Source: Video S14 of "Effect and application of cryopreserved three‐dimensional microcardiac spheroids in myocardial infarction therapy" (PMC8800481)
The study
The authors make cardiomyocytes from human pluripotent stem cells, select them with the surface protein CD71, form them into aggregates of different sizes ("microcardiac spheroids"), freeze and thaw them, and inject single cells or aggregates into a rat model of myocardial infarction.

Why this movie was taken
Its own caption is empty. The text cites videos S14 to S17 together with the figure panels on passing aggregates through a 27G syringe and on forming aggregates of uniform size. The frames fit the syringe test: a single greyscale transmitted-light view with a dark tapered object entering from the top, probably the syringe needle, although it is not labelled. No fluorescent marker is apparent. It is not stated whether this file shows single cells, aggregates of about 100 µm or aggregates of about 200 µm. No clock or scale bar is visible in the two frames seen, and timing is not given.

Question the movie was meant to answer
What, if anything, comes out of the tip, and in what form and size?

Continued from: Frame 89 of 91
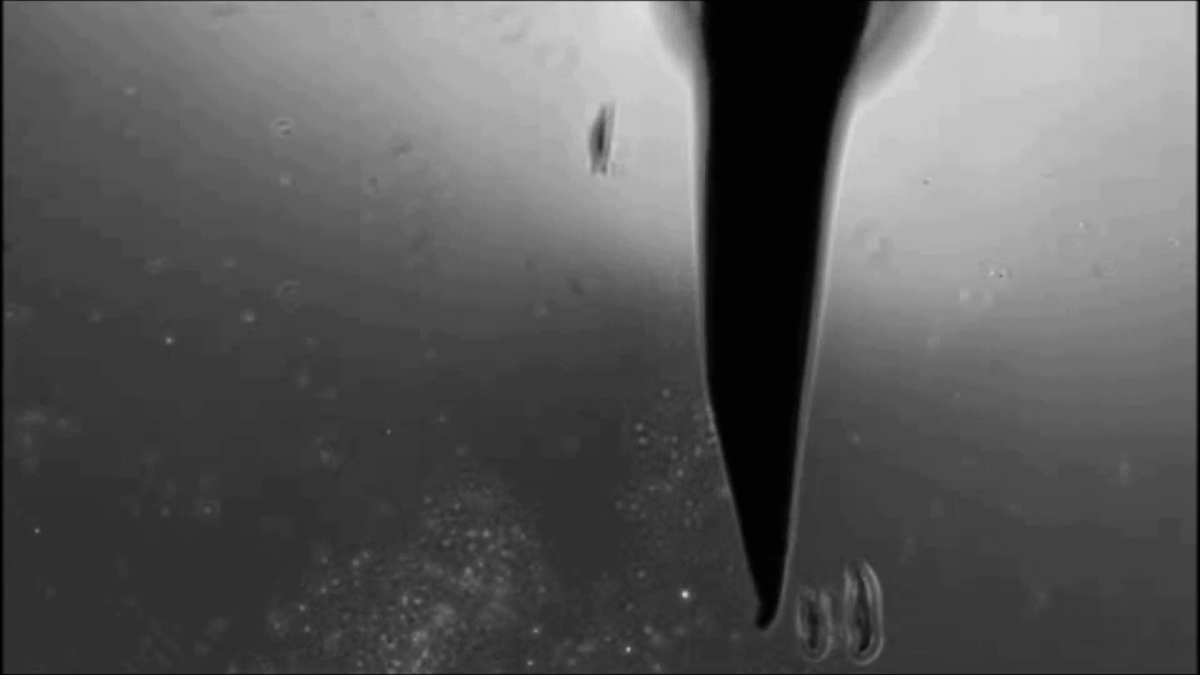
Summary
The system is a suspension of human stem-cell-derived cardiomyocytes, probably being pushed through a syringe needle. Cardiac aggregates generally hold together through N-cadherin junctions, desmosomes and matrix; the bore tests whether that adhesion withstands squeezing and shear. Up to frame 29 the needle is positioned while specks drift in a fading current, and fine granules, perhaps weak seepage or residue, gather beside the bevel. From frame 32 the needle discharges separate small particles from the sloping bevel, and expelled fluid pushes nearby specks outward. By frame 53 continued flow has built a dense cloud. The jet then carries far fewer particles, leaving a gap and a sparser group by frame 62 while surrounding fluid moves in toward the shaft, and one more brief pulse appears by frame 64. Outflow then nearly stops; a faint trail beside the shaft at frames 77 to 86 may be a last trickle or residue. By frame 89 the particles remain separate, and the last small shift probably reflects needle movement. Beating, viability and cell identity cannot be judged.

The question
The movie answers this partly. A dispersed suspension comes out, first clearly at frame 32, densest around frame 53 and best resolved at frames 74 and 89. If the shaft is 27G, most particles are about 15 to 40 µm, fitting single cells, doublets, tiny clumps or debris. No intact 100 or 200 µm aggregate is seen, although overlap could hide small clumps. The elongated bodies near the tip are present from frame 1 and stay fixed, so they are not ejected aggregates. In the companion video S15, whole rounded aggregates about half as wide as the shaft, roughly 200 µm on the same assumption, leave a similar needle and remain compact. Bodies of that size would be obvious here, and aggregates evidently can survive such a passage, so this file is most simply the single-cell case. Without seeing the starting material, shear-dispersed aggregates cannot be fully excluded.

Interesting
First, delivery is uneven: a dense bolus by frame 53, then fast flow carrying few particles, then sparser groups by frames 62 to 74. Cells may settle or concentrate in the syringe, giving tissue sites different doses, or plunger pressure may vary. I am fairly sure of the pattern, not its cause, and the recording updates too irregularly to give flow speeds. Count cells in successive fractions at constant pump speed, with and without mixing.

Second, expelled particles do not visibly regroup through frame 89. In companion video S16, dispersed cells confined in mesh compartments do gather into compact clumps, so contact here may be too brief and sparse; dissociation may also have removed surface cadherins. I am confident none regroup here, but less so of the meaning. Follow them for hours with calcium present or chelated, and stain N-cadherin.

Third, a few bodies near the tip are much brighter than their neighbours at frames 74 and 89. They could be rounded or dying cells, doublets, debris or bubbles; brightness alone is weak evidence. Compare viability, nuclear and cardiac troponin T staining before and after passage.

